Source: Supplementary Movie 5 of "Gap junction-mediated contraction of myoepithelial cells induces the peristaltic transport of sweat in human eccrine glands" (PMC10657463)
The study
The authors isolate eccrine glands from fresh human postoperative skin, stain them alive and film the coiled portion ex vivo, to test whether and how it moves when given drugs that mimic or block nerve signals.

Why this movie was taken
It is a short-interval recording of a gland stained with CellMask Deep Red, a cell membrane dye chosen because it should not interfere with actin. It outlines the secretory duct (thick stripes or concertina-like bands), the excretory duct (a lattice of cuboidal cells) and blood vessels; none is labelled in the frames. Single panel, shown in pale blue-white on black; brighter means more dye. Pilocarpine (10 mM), a drug that mimics acetylcholine, is added; a supplementary figure legend says three minutes after observation began. The printed clock appears to be min:s, from 00:04 to 19:44, about 4 s per frame. Probably spinning-disk confocal. No scale bar.

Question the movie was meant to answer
Does the gland move or change shape after pilocarpine, and if so, where, when and for how long?

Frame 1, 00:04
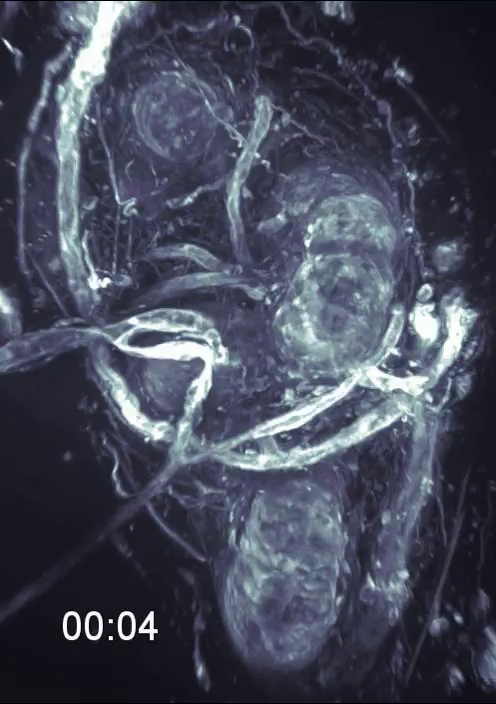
This is the coiled base of a human eccrine sweat gland, kept alive outside the skin. In its secretory tubule, clear cells pump ions and water into a narrow lumen, dark cells add glycoproteins, and spindle-shaped myoepithelial cells wrap the epithelium from outside. The excretory duct then reabsorbs salt as sweat moves toward the surface. In the body, sympathetic nerves release acetylcholine onto muscarinic receptors, mainly M3; calcium rises, driving secretion and, in isolated human tubules, myoepithelial contraction. Pilocarpine will stand in for the nerve, testing whether contraction can move or reshape the whole coil.

By the clock, the drug is still about three minutes away, so this is the unstimulated baseline. CellMask marks membrane, not calcium or contractile activity. The thick, rounded loops, one below the crossing vessels and one above them, are most likely secretory tubule; their transverse creases suggest a tube already bent or folded at rest, so a crease alone cannot count as a drug response. The slender, branching, strongly stained tubes draped across them are probably the blood vessels that supply fluid for sweat. I cannot confidently pick out the excretory duct's cuboidal lattice. One frame cannot show whether the gland is still or spontaneously active.

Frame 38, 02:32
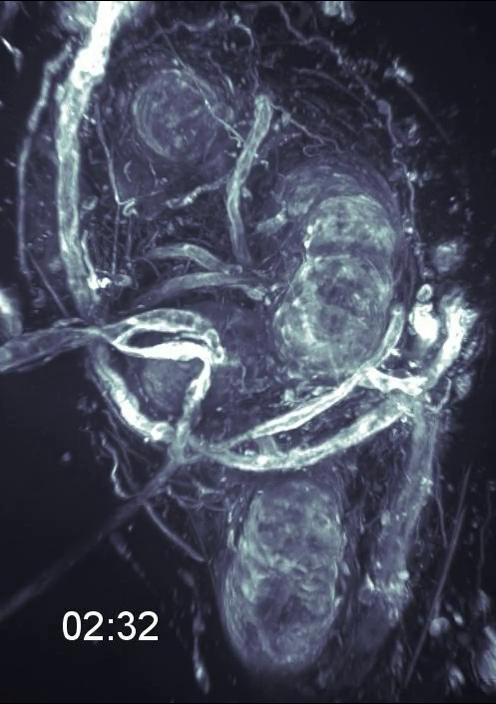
The unstimulated gland stays essentially still, consistent with a secretory coil whose myoepithelial cells are not visibly shortening without a cholinergic signal. The secretory loops above and below the crossing vessels keep their width, curvature and transverse creases across the two and a half minutes. The creases are therefore part of the resting shape, not passing contractions. Excision has cut the gland off from central sympathetic drive, so muscarinic receptors probably receive little acetylcholine. Steady myoepithelial tone, or slow secretion without a shape change, would be invisible with a membrane dye.

The only change I can pick out is small: the probable vessel fork beside the lower loop loosens slightly, and the strand linking it to the upper crossing vessel grows fainter. The loop next to it does not narrow or bend, so passive settling or a slight focus change is likelier than gland contraction. By the stated schedule pilocarpine is still about half a minute away, and this sets a quiet baseline for judging its effect.

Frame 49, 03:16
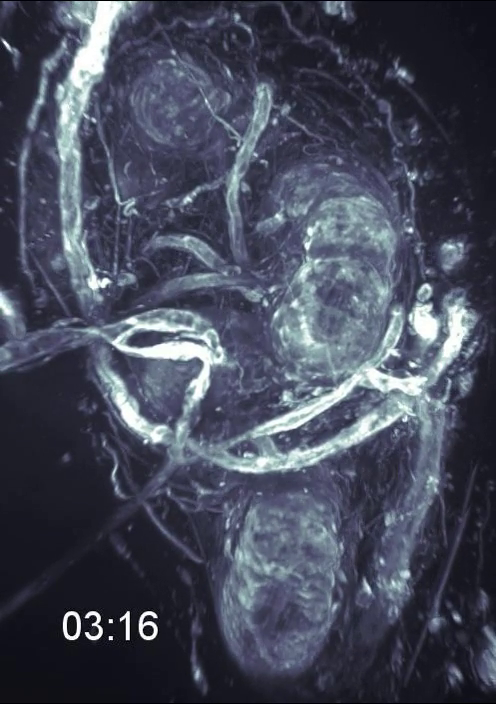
The gland makes its first clear movement, and it is abrupt. The secretory coil holds its resting shape past three minutes, then shifts within about four seconds, between 03:12 and 03:16. The lower loop slides away from the crossing vessels, widening the gap at its upper end. The round profile in the upper coil, probably another tubule bend, shifts the opposite way, and the slender tube beside it moves with it. The pale tube beside the lower loop is also displaced, while the main crossing vessels barely move. These differing directions argue against simple stage drift.

The timing fits pilocarpine reaching muscarinic receptors, probably releasing calcium in myoepithelial cells, whose shortening would tug on neighbouring bends. Fluid disturbance from adding the drug could also displace loosely held loops, and I see no convincing narrowing or new creases to prove contraction. Continued movement or reshaping would favour contraction; a one-off shift would favour a mechanical jolt.

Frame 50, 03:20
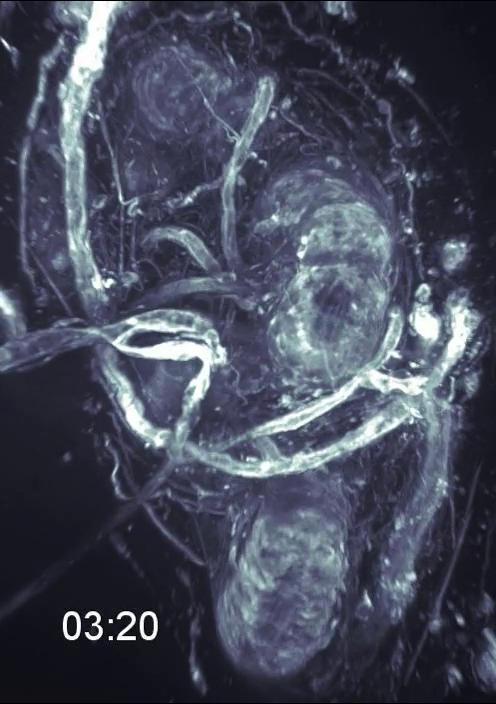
The secretory coil keeps moving for another four seconds, and the lower loop now seems to change shape as well as position. Its end nearest the crossing vessels draws back while its far end barely moves, so the loop looks shorter without narrowing. Its mid-length crease gives way to slanting streaks along one side. Above the vessels, the faint round bend moves further outward with the slender tube beside it, while the large creased loop slides toward the middle of the coil without yet shortening. The crossing vessels are tugged too, by roughly a quarter as much as the lower loop's near end, and not all in the same direction as the loops.

In human eccrine glands, myoepithelial cells lie lengthwise along the secretory tubule (PMC5479532), so their contraction should shorten it more than squeeze it. My earlier note gave too much weight to the lack of narrowing. Pilocarpine-driven shortening is therefore a good candidate, though a loop tipping out of the focal plane could look the same. Eight seconds of movement could still include the disturbance from adding the drug.

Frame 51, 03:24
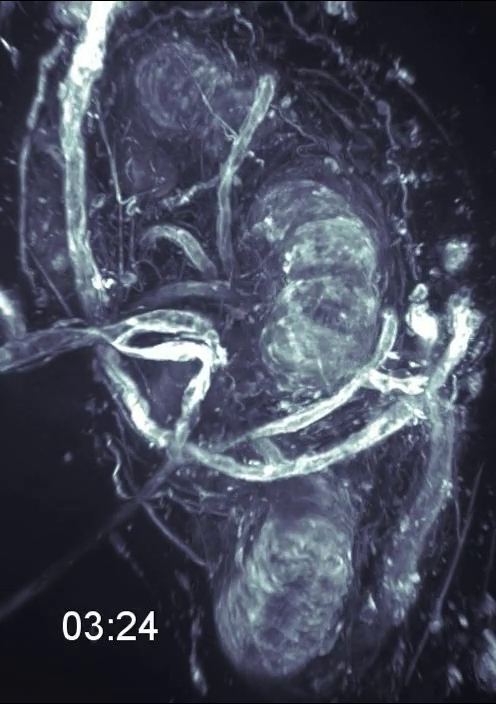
The secretory coil is still moving, and the strongest change is now in the large creased loop above the crossing vessels. Its far end draws down toward those vessels while its near end moves much less, so the loop shortens modestly. The dark hollow between its folds shrinks, and the lobe nearest the vessels bulges more distinctly beside a deepening notch. The slender vessel along its flank is pulled inward, yet the main crossing vessels hold nearly still. The lower loop's near end retreats a little further and its surface streaks rearrange.

Twelve seconds of sustained, local reshaping now makes a single jolt from adding the drug less likely. Pilocarpine is probably making myoepithelial cells shorten along the tubule, bunching its folds like a concertina and towing attached vessels. The shrinking hollow does not prove that a lumen is emptying: it may be a recess between folds, and a loop rolling in depth could also close it.

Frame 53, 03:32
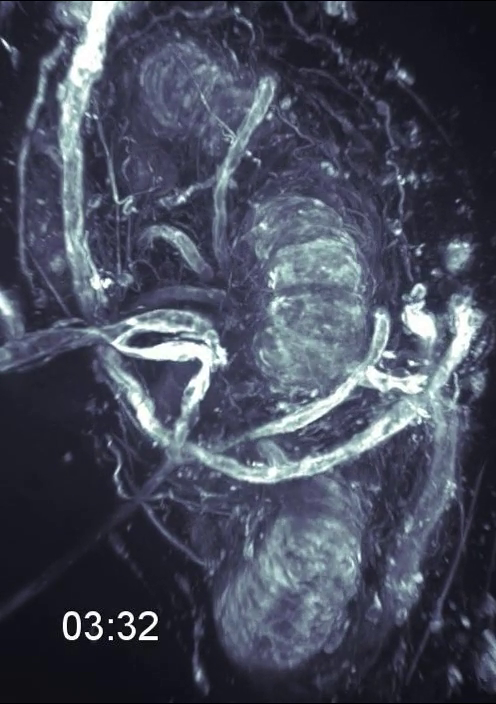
The large loop above the crossing vessels is now shortening at its fastest, about twenty seconds into the response. Its far end continues toward those vessels while its near end stays almost in place, so in eight seconds the whole loop loses about 6% of its length and its folded body about twice that, at nearly constant width. Its folds line up into a straighter stack crossed by a continuous transverse crease. This fits pilocarpine-stimulated myoepithelial cells shortening along the tubule and bunching it like a concertina. The dark hollow is nearly gone by 03:28, probably because neighbouring folds slide or roll over it. The notch beside the nearest lobe also softens as the folds align, so the bulge I described at 03:24 was partly misalignment.

The lower loop no longer retreats: its near end swings back toward the crossing vessels and broadens. The faint upper bend barely moves now, its fast outward shift over. The lower loop's reversal may mean local relaxation, pulling by connected tubule or rolling in depth; this view cannot separate them.

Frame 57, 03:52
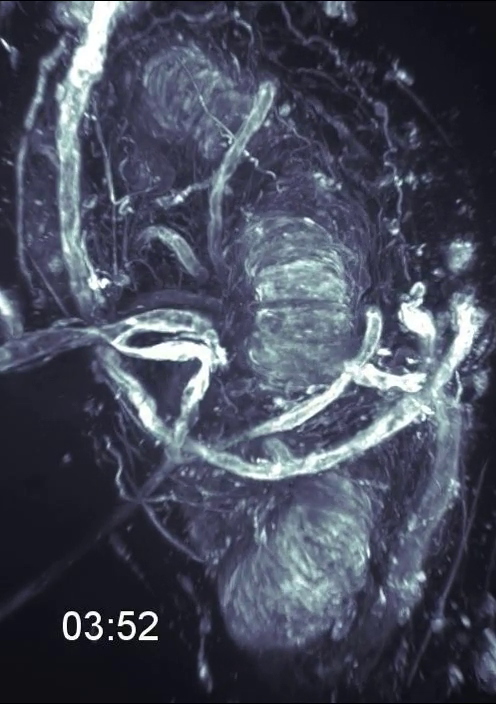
The secretory coil is still contracting nearly forty seconds after its first movement, now as a slower, steady gathering. The large loop's far end keeps drawing toward the crossing vessels while its near end barely moves. The loop loses roughly another tenth of its length since 03:32 and is now nearly a fifth shorter than at rest, with its folded body about a third shorter, at almost constant width. Its folds pack more tightly, the main crease flattens, and a fainter one forms in the lobe nearest the vessels. The loose fibrous tissue around the far end does not follow as far, so a wider margin opens there; the tubule is moving within its surroundings.

The lower loop now shortens from its far end and becomes rounder and slightly broader, which weakens my suggestion that its earlier reversal was relaxation. Its surface streaks form clearer oblique, near-parallel arrays, as expected if myoepithelial cells shorten and twist the tubule, though the membrane dye cannot identify those cells. The dye-poor hollow it had at rest disappears. Such slow, progressive change in both loops fits sustained pilocarpine stimulation far better than a fluid jolt, but tilt in depth may still exaggerate the shortening.

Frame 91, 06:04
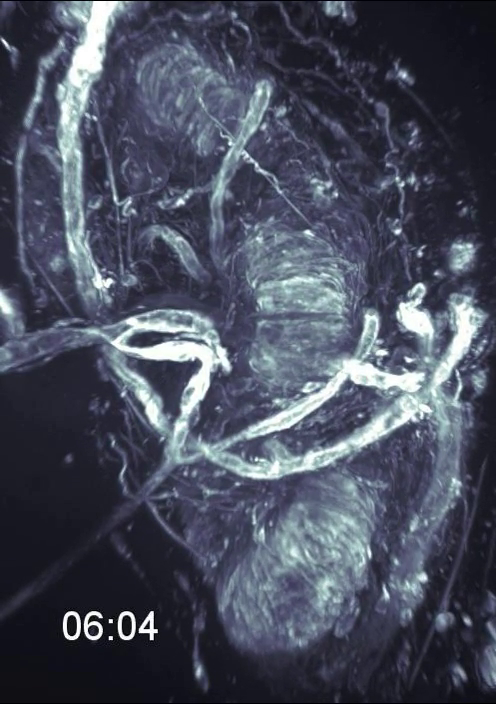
The large secretory loop reaches its tightest while the lower loop, under the same drug, already begins to let go. The large loop's folds and main crease creep toward the crossing vessels until about 05:20, leaving it nearly a quarter shorter than at rest, then hold to 06:04. The far part gains finer transverse bands. Pilocarpine, which acetylcholinesterase does not break down, is probably still driving the muscarinic receptors there. A slack, wavy fibre, perhaps a capillary or nerve, is drawn into a straight line reaching toward this loop's far end. That is better evidence of real pulling than the outline alone. The round upper bend edges away from the large loop, and its bands sharpen.

The lower loop's far end draws in slightly until about 04:50, then from about 05:20 it extends again and swings back toward its resting side, regaining a third to a half of its retreat by 06:04. The dye-poor hollow it had at rest reappears among its streaks, so it is probably unrolling toward its resting arrangement rather than opening a lumen. Earlier myoepithelial relaxation in this segment could explain this; so could the still-tight neighbouring tubule drawing it out. The vessel fork also becomes clearer, so tissue is shifting in depth.

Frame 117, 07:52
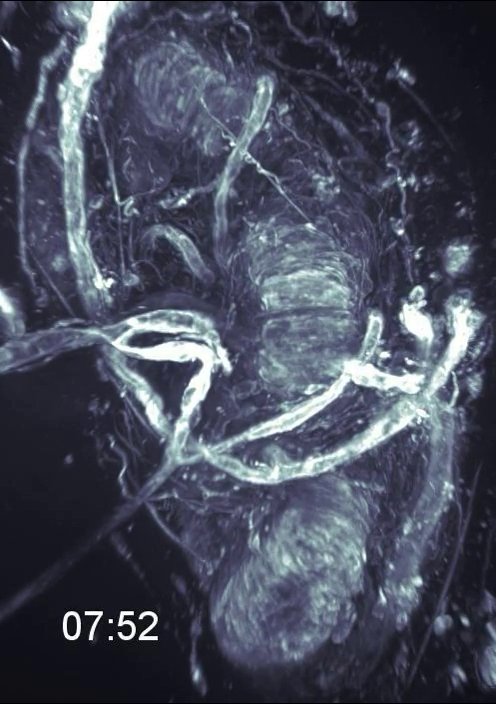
The lower secretory loop completes the largest movement since the first contraction, and it is a re-extension. It moves fastest between about 05:40 and 06:30 and slows by 07:20, when its far end has practically returned to its resting reach. The pale tube beside it shifts the same way. The loop stays displaced sideways and its streaks remain oblique, so its length recovers more than its orientation. Its dye-poor hollow is clear again, as at rest, and still cannot be read as an opening lumen.

The large loop lags behind. It holds its tightest shape to about 06:30, then begins to lengthen as its folds and main crease back away from the crossing vessels, and by 07:52 it has regained about a fifth of the length it lost. The crossing vessels themselves slide slightly toward the lower loop. The fibre at the large loop's far end stays straight, as expected while most of that shortening remains.

Partial myoepithelial relaxation in the presumed presence of pilocarpine, as receptors desensitise or calcium falls, would explain loosening in both loops at different times. Elastic recoil or rolling of connected bends could add to it, and the membrane dye cannot separate these.

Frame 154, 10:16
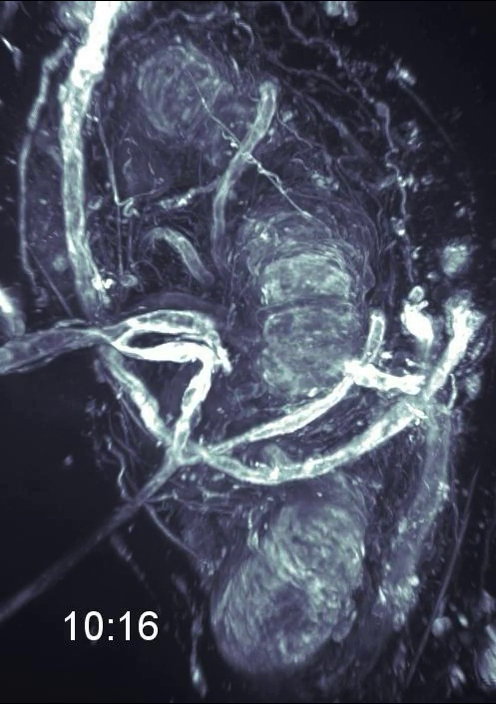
The large secretory loop relaxes steadily throughout this interval, about five to seven minutes after the coil first moved. Its far folds and main crease draw away from the crossing vessels while its near end stays almost in place, and by 10:16 it has regained rather more than half of the length it lost. The pace falls gradually, with no pause and no renewed burst, so this looks like the tail of one slow recovery rather than a second contraction. The fibre at its far end grows slightly wavier, as falling tension would predict.

The lower loop keeps the reach it recovered earlier. An oblique furrow and a notch on its flank become gradually clearer, separating a rounded near lobe from the lobe with the dye-poor hollow. The upper bend turns from an elongated, banded profile toward a rounder, concentric one, close to its resting appearance. The main vessels shift only slightly, which argues against stage or whole-sample drift.

Pilocarpine is presumably still present, so falling myoepithelial tone probably reflects desensitised receptors or declining calcium, neither of which the membrane dye reports. The furrow may mark folding as connected segments lengthen and settle against each other, or a bend rolling in depth.

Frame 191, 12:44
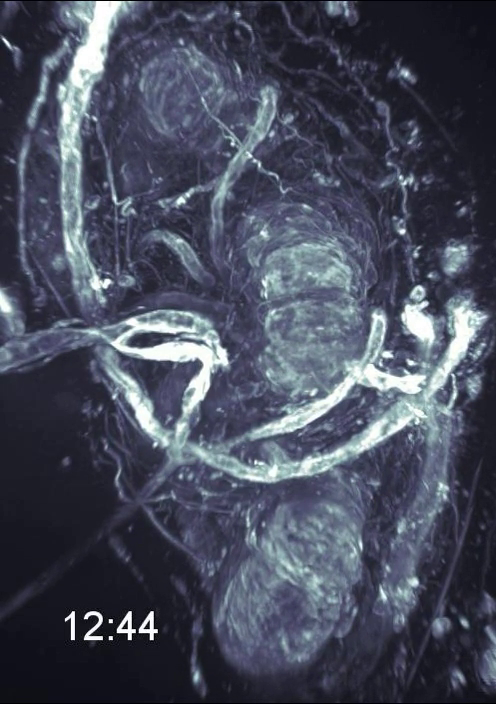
The large secretory loop keeps easing, more slowly, seven to nine and a half minutes after the coil first moved. Its far folds and main crease slip a little further from the crossing vessels while the nearest end stays almost in place, and by 12:44 it has regained about 70% of the length it lost. The fibre reaching toward its far end, straight while the loop was tightest, is now visibly wavy; the waves have built up gradually. Tension on this side has dropped, as partial myoepithelial relaxation would predict. Pilocarpine is presumably still present, so receptor desensitisation or falling calcium could explain this, but neither is visible here.

The response is not simply reversing. The lower loop keeps its notch and oblique furrow, which it did not have at rest, although the upper bend now looks round and concentric much as it did before the drug. From about 11:00 the upper crossing vessel's link to the fork fades and the fork's stem dims, while nearby vessels remain bright, suggesting local movement in depth. Rolling of connected segments could therefore also have helped slacken the fibre.

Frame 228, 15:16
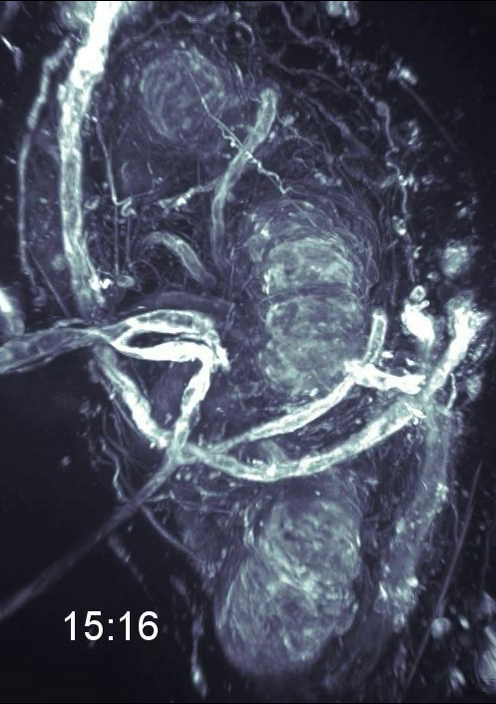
The secretory coil is now close to settled, nine and a half to twelve minutes after it first moved. The large loop lengthens only slightly more, to within about 6% of its resting length, and its folds and main crease slow almost to a stop. A shallow furrow across the lobe nearest the crossing vessels shows a little more clearly as the lobe settles. In the lower loop the near lobe and oblique furrow change slowly and slightly, and streaks gradually fill in the dye-poor hollow, making a lasting open lumen still less likely. The main vessels and upper bend stay almost in place.

Nothing in this interval resembles the fast shortening that followed pilocarpine's scheduled addition, so there is no sign of a second contraction. Slowly waning myoepithelial tone and passive settling of folds against their neighbours would both produce this decelerating approach to a new shape. The fibre stays wavy, so there is no renewed pull on that side. The gradual filling of the hollow probably reflects a slight roll or shift in depth rather than secretion, which the membrane dye does not report.

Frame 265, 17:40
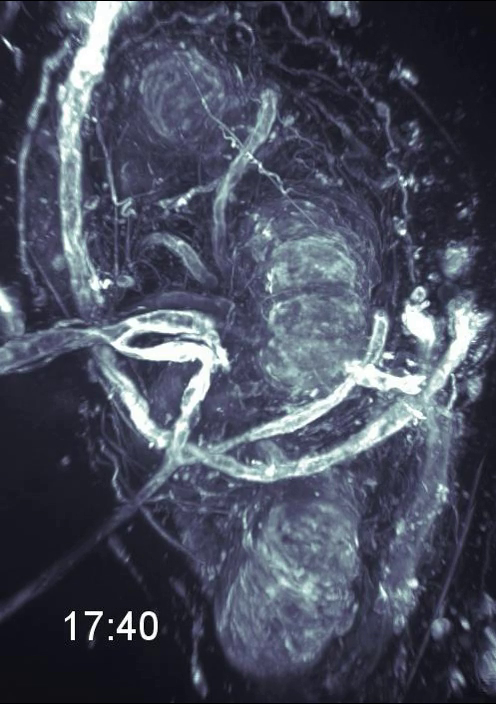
The secretory coil is essentially still, holding the partly recovered shape it has settled into. The large loop's length, width, main crease and near-lobe furrow do not measurably change, and the crossing vessels hold their place. The lower loop keeps its rounded near lobe and oblique furrow, with only a very slow creep of that lobe toward the far end, and the upper bend stays concentric.

More than fourteen minutes after first moving, the gland has recovered most of its length but not its resting arrangement: the large loop still sits nearer the middle of the coil with its folds closer together, and the lower loop stays displaced sideways. Continued pilocarpine could be sustaining a small residual myoepithelial tone. Stillness alone cannot prove active contraction, however: folds caught against neighbouring bends and connective tissue could hold this shape after the cells relax.

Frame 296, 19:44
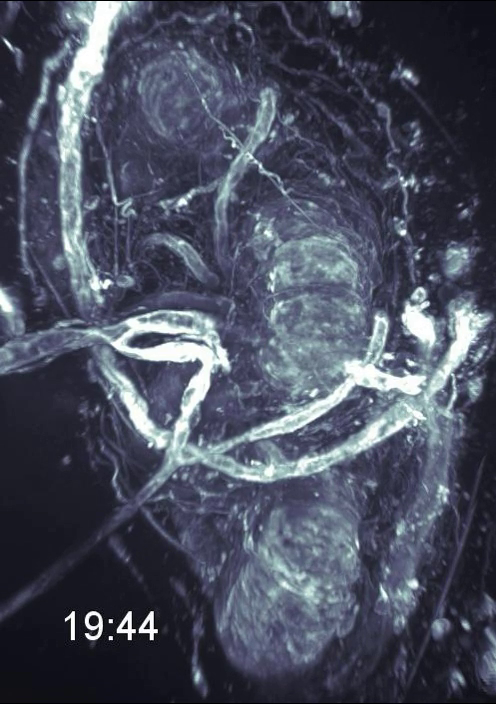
The secretory coil stays nearly still to the end of the recording, sixteen and a half minutes after it first moved. In the large loop, the folds and main crease stay essentially in place. The lower loop keeps its oblique furrow; its rounded near lobe spreads slightly toward the far end. The crossing vessels hold their positions.

Overall, the gland contracted quickly within half a minute of the scheduled pilocarpine addition, was tightest about two to three minutes later, then relaxed smoothly and incompletely. The lower loop re-extended first, by about 07:20; the large loop took until about 14:00 and ends about 6% shorter than at rest, with its folded body about 15% shorter. Myoepithelial shortening followed by partial relaxation is the best explanation, but rolling in depth probably added to it. The final quiet could reflect slight steady tone, desensitised receptors, or relaxed folds held by surrounding tissue. Without washout or a muscarinic blocker, this movie cannot say which.

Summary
In the eccrine coil, acetylcholine normally acts on muscarinic receptors to drive secretion and myoepithelial contraction; pilocarpine replaces the nerve here. Until about 03:12 the secretory loops hold their resting shape. Between 03:12 and 03:16, shortly after the scheduled drug addition, they shift abruptly in different directions. The large loop shortens fastest around 03:24–03:40; by 03:52 it is nearly a fifth shorter and its folded body a third shorter, at nearly constant width, as expected if myoepithelial cells, which lie lengthwise on the tubule (PMC5479532), shorten and bunch its folds. It is tightest at about 05:20–06:30, nearly a quarter shorter than at rest, and the fibre at its far end is taut. Relaxation follows. The lower loop re-extends first, from about 05:20, reaching its resting extent by about 07:20. The large loop lengthens smoothly from about 06:30, recovers over half of its loss by 10:16 and about 70% by 12:44, and is nearly still from about 14:00 to 19:44. It ends about 6% short, and the coil keeps an altered arrangement. The main crossing vessels shift much less than the most mobile parts of the loops.

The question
Largely yes. The gland moves and changes shape after pilocarpine's scheduled addition: 00:04 and 02:32 show the quiet baseline, 03:16–03:52 the fast response, about 05:20–06:30 the peak in the large loop, and later frames a slow, incomplete relaxation. Movement is mainly in the secretory loops, while attached vessels and fibre are probably towed. The fast phase lasts under a minute, peak shortening about a minute, and recovery about eight minutes; I see no second contraction. I cannot identify the excretory duct securely, so its response is unanswered. Addition is not visible, and this movie has no vehicle control, blocker or washout. In the paper's companion movies, a gland without pilocarpine and one pretreated with atropine show very little internal movement, while another pilocarpine-treated gland moves clearly, which supports a muscarinic cause. Rolling in depth may exaggerate shortening, so its true size remains unproven.

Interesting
First, neighbouring segments relax at different times. The lower loop re-extends while the large loop is still at its tightest. Receptor density, myoepithelial tone or tethering may differ along the tubule, or the tight loop may draw its neighbour out. Confidence is high in the timing, low in the cause; volumetric imaging with myoepithelial calcium reporting could test this.

Second, the large loop relaxes although the drug is presumably still present. Desensitised receptors, falling calcium or fatigue could explain this. It is not universal: nuclei in the companion pilocarpine-treated gland stay displaced to the end of its movie. Confidence is high in the relaxation, low in its cause; test with calcium imaging, a second dose and delayed atropine.

Third, length recovers better than arrangement. The lower loop regains its reach but stays displaced sideways with a new oblique furrow, and the large loop stays shifted toward the middle of the coil. Folds may slip past each other during contraction and then be held by surrounding tissue, or some tone may persist. The fibre, straight at the large loop's tightest and wavier as it lengthens, favours falling tension. Confidence is moderate; delayed atropine, or relaxing the cells directly, would show whether the remaining change is active.

